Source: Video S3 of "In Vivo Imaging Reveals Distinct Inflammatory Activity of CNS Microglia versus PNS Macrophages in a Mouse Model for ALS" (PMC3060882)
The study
The authors use two-photon imaging in living, anaesthetised mice to follow microglia and axons in the spinal cord, and macrophages and axons in peripheral nerve tissue, in the SOD1-G93A mouse model of ALS at different ages. They also cut single axons with a laser and film the surrounding cells.

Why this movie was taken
It is the 60-day-old (preclinical) SOD1-G93A case, filmed in the lateral column of the lumbar spinal cord, for comparison with control mice and other ages. Microglia express EGFP (green); blood monocytes also carry EGFP. Projection neuron axons express EYFP, displayed in red. The laser lesion is set at 0 min; its site shows as autofluorescence, marked by an arrow according to the caption. Single panel, rostral to the left. Each frame is a maximum intensity projection of a z-stack, about 90 s apart, from 15 min before to 180 min after the lesion; time is printed in the frames. Scale bar 20 µm.

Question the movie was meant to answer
What do microglia near the cut axon do before and after the lesion, if anything, and when?

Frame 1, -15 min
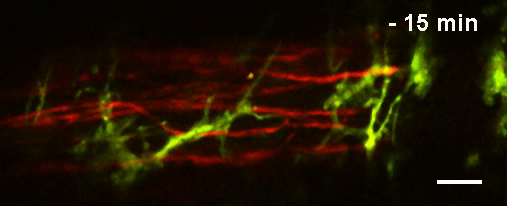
Microglia here share the lateral white matter of the lumbar cord with long projection axons, which run as roughly parallel EYFP-filled fibres along the rostrocaudal axis. In healthy CNS, microglia hold their somata still while fine processes extend and retract, sampling axons and glia. When tissue is injured, ATP and related nucleotides, sensed largely through P2Y12, draw those processes toward the damage within minutes. Cutting one axon will test whether that surveillance and directed response work in a preclinical SOD1-G93A cord, where mutant SOD1 is present but overt disease has not begun.

Before the cut, the axons show no obvious fragmentation or end bulbs; where they fade caudally, they probably leave the imaged volume. The EGFP cells are branched: one sends a thick, oblique trunk with finer side branches across several axons, and a more caudal group has stout processes with rounded, knob-like swellings. These stout forms could reflect early reactivity, but white-matter microglia are often elongated, and some rounded profiles could be EGFP-positive monocytes. Processes cross several axons, though overlap in a projection does not prove contact. One frame cannot show motility, so the remaining pre-lesion frames must supply the baseline.

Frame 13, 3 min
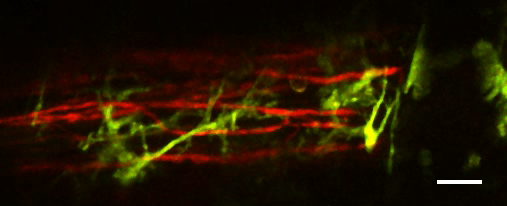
Before the cut, the microglia survey without migrating. Their main bodies and trunks hold position while fine branches are remodelled: the oblique cell's long distal tip shortens from -15 to -3 min as a neighbouring side branch lengthens. Actin and microtubule turnover probably drives this, so basic motility is present in this preclinical SOD1 cord.

The laser's small autofluorescent ring first appears in the frame whose own clock reads 0 min, one frame before this one, so the cut is only about 1.5 min old. It sits just under the upper axon, where a fainter fibre converges on it, rostral to the knobbed cell group. The axon's EYFP just caudal to the ring drops by about 40% at once while the rest of the fibre stays bright, consistent with immediate severing, though local bleaching would look alike. Over the same step, the oblique cell's trunk looks thinner with more fine branches near its tip, and faint EGFP processes appear around the caudal group. This could be the first response to signals such as ATP released at the injury, but a slight focal shift could also reveal different branches, and nothing has clearly converged on the ring.

The stout caudal bodies stay put, which argues against crawling monocytes; perivascular macrophages remain possible. The axons' shared caudal cutoff may be shadowing by an overlying vessel rather than fibres leaving the volume.

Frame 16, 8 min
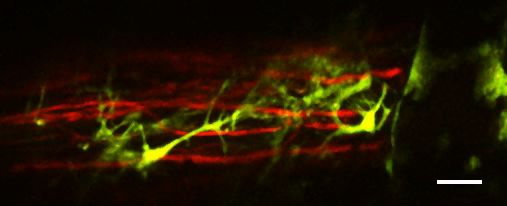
Microglia now send processes toward the injury, a directed response within about 6 min of the cut by the movie's own clock. The caudal microglia's rostral arm bears bulbous tips by 4 min, then branches and reaches the near side of the ring, advancing roughly 8 µm in 5 min. The oblique cell's distal branches extend caudally, and faint EGFP processes gather above the upper axon. This convergence from several sides favours a response over the focal shift I considered at 3 min.

ATP from the cut, sensed through P2Y12, may bias actin growth toward the lesion. Nitric oxide is another candidate: methylene blue, which blocks its pathway, strongly suppressed this response in the lateral column in related work [PMC3428282]. This movie shows neither signal. The processes lead, but the cells behind them are already changing: at the rostral base of the oblique trunk a compact bright body condenses between 4 and 8 min as membrane around it thins, and the caudal soma broadens and its arm thickens. Cytoplasm is probably gathering toward the lesion, though focus may contribute. The knobbed "bodies" noted earlier look more like the caudal cell's processes, making monocytes less likely.

The cut axon is dying back. Its bright caudal stump now begins about 9 µm from the ring, while fibres beside it keep their EYFP. That is more than bleaching of the laser spot and fits acute axonal degeneration, which in rat optic nerve activates calpain within 5 min [PMC5109185].

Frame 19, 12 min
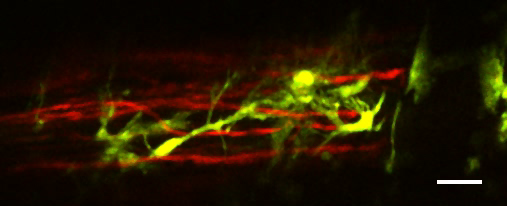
Microglia have now closed around the lesion. The faint EGFP veil above the cut axon draws together by 9 min, and bulbous endings wall in the ring. They merge into a bright cluster by 10 min and a compact ball about 9 µm wide by 12 min, with a smaller knot on the opposite side. Because the ball condenses from processes already there as the veil thins, it is probably packed process endings filling with cytoplasm, although a soma or a monocyte arriving from another depth is possible. Such wrapping may contain leaked contents and debris; uptake is not shown.

The cut axon's bright stump keeps retreating caudally and now begins about 13 µm from the ring. Its degeneration and the microglial closure therefore run side by side, and the movie does not show that either causes the other.

The responding cells are also polarising. The caudal soma stays put, extends a fan of fine branches toward the cut and loses much of its rear loop. The oblique cell's bright body shifts about 6 µm up its trunk, leaving a thin tail: its soma, or at least its cytoplasm, is now moving toward the injury.

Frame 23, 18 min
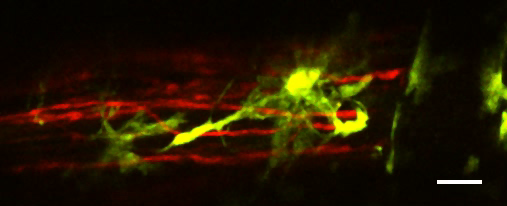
Microglia are now committing more of their bulk to the lesion. The ball on the cut axon swells from about 9 to 15 µm across and fuses with the opposite knot by 15 min. Most growth comes in the first 3 min; a smaller lobe follows by 18 min. Processes still run into it and no separate soma is seen to arrive, so cytoplasm streaming into the endings probably feeds it, though a cell rising from another depth remains possible.

The oblique cell's body advances another 9 µm or so, dragging a tail that hooks, then shortens as its side branches thin. Actomyosin contraction at the rear would explain this. Its advance strengthens the case for soma movement.

The caudal cell holds its place but withdraws its rear spikes and curls into a C around a neighbouring axon, which keeps its EYFP: probably incidental wrapping rather than attack. Round dark gaps between processes could be unlabelled myelinated fibres or phagocytic cups; uptake remains unproven.

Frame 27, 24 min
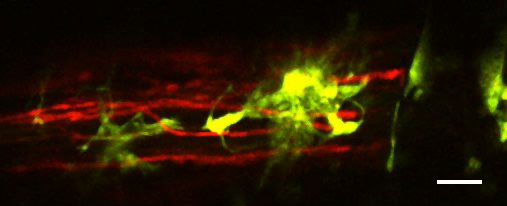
The oblique microglial cell is now plainly migrating. Its bright body advances about 17 µm in 6 min, roughly twice its earlier pace, while the rear tail is absorbed and the cell becomes stubby. Two thin side branches stay nearly in place as the body slides up to their bases, so the soma is probably following a process already anchored near the lesion, pushed by rear contraction.

At the cut, the microglial mass spreads more than it swells. A second bright lump appears beside the ball at 20 min and joins it by 24 min, as the meshwork between ball and caudal cell brightens. Probably cytoplasm is still flowing into the processes; its ring-like profiles could be cups or encircled fibres.

The caudal cell's outer limb thins to a thread and its bulk gathers on the lesion side. The encircled axon keeps its EYFP, further supporting incidental wrapping. About 80 µm rostral, another microglial cell remodels its branches but stays put, so migration remains local so far.

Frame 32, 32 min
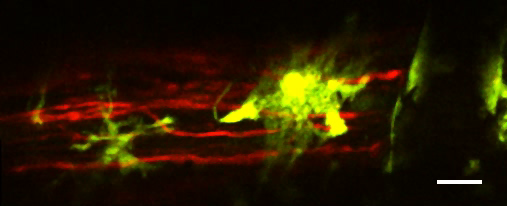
Migrating microglia now shed their rear attachments while slowing near the lesion. The oblique cell advances about 9 µm in 8 min, less than half its previous pace. Its lower side branch thins and vanishes by 28 min, and its bulk shifts into a broadened front as the rear tapers. The surviving upper branch keeps its tip in place while its base is drawn forward, becoming a trailing tail. Probably the cell is crowding against the existing meshwork, or the attractant gradient is weakening.

The caudal cell's thread around the neighbouring axon is gone by 27 min, and its body compacts lesionward. The released axon keeps its EYFP, so wrapping caused no visible damage.

The cut axon behaves differently: its bright stump now begins 20 µm or more caudal to the ring, and the stretch left behind has lost about half of its EYFP. Because neighbouring fibres at the same level do not fade with it, this is probably dieback of the severed fibre rather than general bleaching.

The ball at the cut stays about 15 µm wide while the surrounding mesh grows denser: consolidation rather than further swelling. The rostral cell only rearranges its branches.

In the dark caudal zone, faint rounded bodies about 8 µm wide appear briefly. They are probably monocytes in a vessel, supporting my shadowing idea; none visibly reaches the lesion.

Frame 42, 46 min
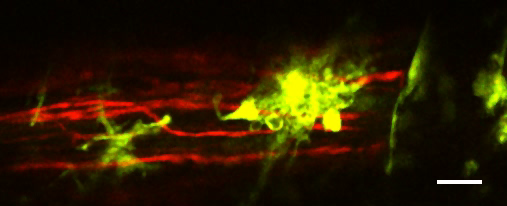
Microglia at the lesion switch from gathering to fine remodelling of their contacts. Little moves until about 39 min. Then the oblique cell, its body almost stalled, sends short processes from its front at 42 min, and by 46 min a bright EGFP ring about 7 µm wide sits just ahead of it. More small rings and bulbs open in the meshwork and above the cut axon's caudal stump, while the ball looks more lobed and the veil below thins into strands. Membrane is probably folding around material as phagocytic cups or large vacuoles. The rings' dark centres contain no visible EYFP, so they could hold myelin or unlabelled debris, or encircle intact fibres.

The oblique cell's trailing tail keeps its tip until 44 min, then shortens into a blunt end, as if its anchor let go. The caudal soma withdraws its foot and rounds into an oval without moving toward the cut.

Along the cut axon, the stretch within roughly 25 µm caudal of the ring now holds only about 30–40% of its starting EYFP, while the fibre beyond it stays bright. The small rings nearest this stretch are therefore beside a degenerating axon, although uptake of its contents is not shown. The rostral cell only rearranges its branches, so recruitment remains local.

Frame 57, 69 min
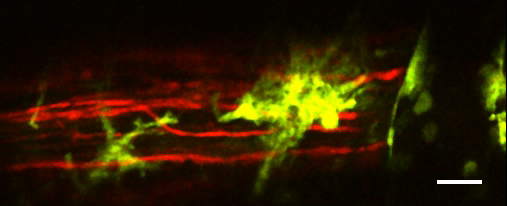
Microglia at the lesion are loosening the compact ball into a broader, lace-like mesh. The ball stays dense until about 54 min, then its bright core breaks up, and by 69 min EGFP is spread more evenly. Meanwhile the 7 µm ring narrows from about 54 min and is lost into the mesh by 69 min. A shrinking lumen fits a closing cup or emptying vacuole better than an encircled intact fibre, though another gap, present from 54 min, persists and could surround one.

A thick strand also builds across the lower axons. It carries a bulb at 54–57 min and is a denser, granular column by 69 min. It could be new outgrowth or a deeper microglial cell joining; its direction of growth is unclear.

The oblique cell blends into the mesh but keeps its tail, so its migration has stalled. The caudal soma stays put. The cut axon's dieback has also paused: its faded stretch stays at about 45% of starting EYFP and the bright remainder beyond it does not retreat clearly further. Round EGFP cells, probably monocytes, appear beside the elongated cell bordering the presumed vessel; none reaches the cut.

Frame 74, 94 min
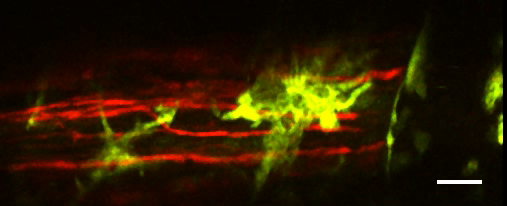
Microglia at the lesion are hollowing out and spreading along the cut axon rather than gathering more bulk. By 85–94 min the mesh has thinned into walls around gaps, and a dim, rounded region about 15 µm wide stands out behind the oblique cell's bright body. That is large for a phagocytic cup, so it more likely marks an unlabelled cell body or a lacuna the processes skirt. A smaller bright ring in the lower strand is clearest at 78 min and lost by 85, consistent with a cup closing or a vacuole emptying. The older gap above it does not close, and at 94 min processes outline it sharply, as they might around a standing fibre.

Caudally, blunt lobes lengthen by 85–90 min into an arm alongside the cut axon's caudal stump. The axon beside this arm had already lost about half of its EYFP, so the microglia are extending along a degenerating segment rather than an intact one; uptake is still not shown.

In the dark zone, pale round EGFP cells change position between frames, and brief streaks at 78 and 94 min suggest others passing fast during the scan. This strengthens the case for monocytes in a flowing vessel; none is seen crossing to the cut. The rostral cell has lost most of its rear branches and thickens the tip of its lesion-facing arm, but its base does not move.

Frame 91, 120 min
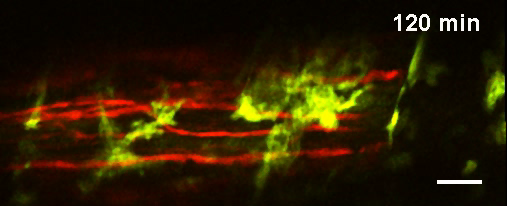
Microglia are now opening gaps in the mesh and pulling in exposed processes rather than recruiting more bulk. The oblique cell's trailing tail shortens from about 103 min and is gone by 111 min, yet its body hardly advances: this is rear retraction without migration. Between that cell and the caudal group, the mesh thins and a gap opens by 108–111 min, exposing an axon's continuous EYFP beneath.

The lower strand reorganises into a basket of small rings by 108–111 min, then narrows around one open ring by 120 min. Membrane folding into cups or vacuoles would explain this, but so would processes fitting around unlabelled fibres; uptake remains unproven.

The rostral cell's lesion-facing arm becomes thicker and knobbier while its upper branch fades, and its base stays put. This suggests delayed, weak polarisation, but another cell still farther from the cut brightens over the same period, so nonspecific activation or a small depth change is equally possible.

As the mesh thins, the cut axon's faded stretch comes into view as a dim thread with about half its original EYFP, continuous with the brighter stump beyond. The microglia have not cleared it. The elongated cell along the presumed vessel shifts its bulk along its length, as a perivascular macrophage might; pale round cells again appear beyond it without reaching the cut.

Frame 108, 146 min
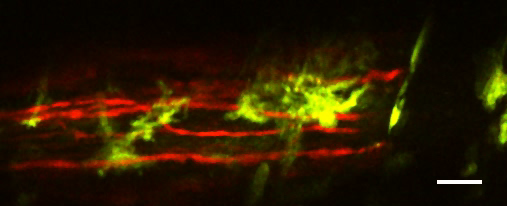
Microglia at the lesion are now folding and re-spreading their membrane rather than advancing. By 129 min the oblique cell's compact body arches a limb around the dim rounded region, nearly enclosing it. From 136 min the loop loosens, and the body dims and pushes a blunt foot about 4 µm rostrally, away from the cut. Its polarity toward the lesion is probably weakening, though reversed migration is not established.

The open ring in the lower strand closes or collapses between 132 and 136 min. The strand then thins, and its upper end draws back from the mesh by roughly 13 µm, leaving an oval EGFP body below the lower axon. This looks like a retracting process or a separate cell letting go of the lesion.

Small puncta with mixed EGFP and EYFP signal appear in the mesh from about 136 min. They could be engulfed axonal debris, but autofluorescence or overlap in the projection is equally plausible. The cut axon's faded stretch is unchanged at about half its starting EYFP.

The elongated vessel-border cell swells at one end while its middle thins almost to a break, so it may be two cells end to end.

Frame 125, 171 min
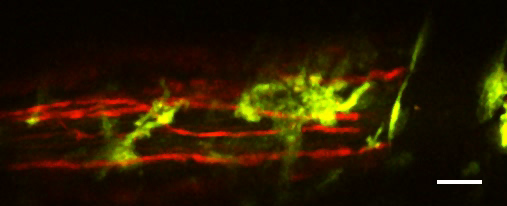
Microglia at the lesion are now holding a stable enclosure, while new protrusion appears elsewhere. The oblique cell's loop closes again: by 162 min a nearly continuous EGFP rim surrounds the dim rounded region, with faint strands across it, and remains at 171 min. A rim this large and lasting fits processes skirting an unlabelled cell or lacuna better than a phagosome. The caudal cell keeps one stout arm angled toward the cut axon's caudal stump, whose near stretch stays dim and whose far part still carries EYFP; the mixed puncta persist without visible clearance.

Near the presumed vessel, a speck on the lowest axon enlarges by 154 min, forks by 159 min, then extends a thin branch to about 10 µm by 171 min. This is active outgrowth, probably a process from an out-of-plane microglial cell or perivascular macrophage. The axon beneath remains continuous.

The rostral cell loses small side spikes, and EGFP gathers near its lesion-facing tip while its base stays put, modestly favouring delayed polarisation. The oval body below the lower axon fades from view by 159 min; its fate is unclear.

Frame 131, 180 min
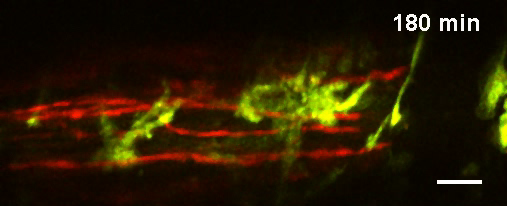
The elongated cell at the presumed vessel border is redistributing its bulk into a side arm, while the lesion enclosure holds. The new branch on the lowest axon meets this cell's lower body by about 176–178 min. By 180 min the former lower tip has withdrawn, leaving a bright elbow and a continuous arm to the axon. The branch therefore probably belongs to this cell, not to an out-of-plane microglial cell, although two cells in contact could look alike. This could be perivascular macrophage remodelling; a link to the cut is unproven.

In the dark zone, a pale round cell at 172 min elongates and shifts roughly 12 µm per frame through 176 min, if it is one cell. That suggests a monocyte crawling along the vessel wall; it does not head for the lesion.

At the cut, the rim persists and the cut axon's near stretch remains as a dim thread at about half its original EYFP. Three hours on, local microglia have responded promptly and wrapped the injury without visible monocyte entry. The axon died back early, but what remains of it has not been cleared.

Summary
Microglia in the lumbar white matter survey the axons with motile processes and turn into a directed containment response when an axon is cut. From -15 to -3 min they remodelled branches without moving their bodies. By 8 min processes converged on the cut from several sides. ATP through P2Y12 is a likely guide and nitric oxide signalling another, since methylene blue, which blocks that pathway, cut this lateral-column response to about 12% of control in related work [PMC3428282]; neither signal was imaged. By 12 min the microglia had formed a compact ball on the lesion, which swelled to about 15 µm by 18 min. The oblique cell's bright body condensed at its rear from 4 min and then travelled about 45 µm, fastest at 18–24 min and nearly stalled by about 32 min. Meanwhile the cut axon died back: its bright caudal stump retreated 20 µm or more by 32 min, then held, leaving a dim stretch with roughly half its EYFP. After 46 min small rings opened and closed, and the ball loosened into a lace-like mesh, which hollowed and thinned until about 120 min. A large rim enclosed an unlabelled region by 162 min and lasted to 180 min. Neighbouring axons kept their EYFP; I saw no monocyte cross to the cut.

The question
Before the cut, microglia near the axon hold position and remodel branches. Afterward they extend processes toward it within 8 min and wrap it by 12 min, and about 1.5 min earlier if counted from the frame stamped 0 min. At least one cell apparently migrates there by about 32 min, and microglia remain around the lesion to 180 min. The movie answers this clearly for timing and direction: compare -15, 8, 12, 24, 46 and 180 min. It answers only partly what the contact achieves. Axon dieback runs alongside the wrapping, uptake of debris is not shown, and a cell rising from another depth could have contributed to the ball.

The companion movies show that a directed response is not peculiar to the mutant. EGFP within 25 µm of the cut rose about 7-fold by 60 min here, against about 5-fold and 2-fold in two lateral-column control movies, 4-fold in a 75-day mutant and 2-fold in a 120-day clinical mutant. This movie therefore shows a strong, fast response, but starting signal, field and saturation differ between movies, so single lesions cannot prove that it is heightened. The axon also beads and fragments in a control movie, so axonal degeneration as such is not a mutant effect.

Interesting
1. The oblique cell moved its bright body to the lesion, whereas the caudal cell, already closer, sent processes but stayed put. In a detailed control movie the bright somata shifted by less than about 10 µm in an hour. Distance, prior contact or the preclinical state may decide whether a microglial cell migrates. Confidence is moderate for soma movement, low for the rule. Test: label nuclei, cut at varied distances in both genotypes, and block P2Y12 or nitric oxide signalling.

2. The enclosure around a dim region about 15 µm wide opened and closed again, outlasting the small rings. Microglia may be skirting an unlabelled cell or lacuna; the small rings may be phagocytic cups, as the authors describe early phagocytosis in the 75-day mutant movie. Confidence is moderate that these differ, low on their contents. Test: myelin and nuclear dyes, a phagosome marker, and electron microscopy of the same site.

3. The cut axon's dieback began before the ball formed and largely stopped by about 35 min, while the wrapping lasted for hours. Calpain acts within minutes in acute axonal degeneration of the rat optic nerve [PMC5109185], so early dieback may be axon-intrinsic, with microglia only containing its products. Confidence is high for EYFP loss, low for independence from microglia. Test: calcium imaging, calpain inhibition, and cuts with microglia depleted.

4. The elongated cell bordering the presumed vessel formed an arm to the lowest axon at 154–180 min. It could be a perivascular macrophage responding late or remodelling spontaneously. Confidence is moderate for outgrowth, low for identity or cause. Test: vessel dye, CD206 staining, and uncut controls imaged equally long.

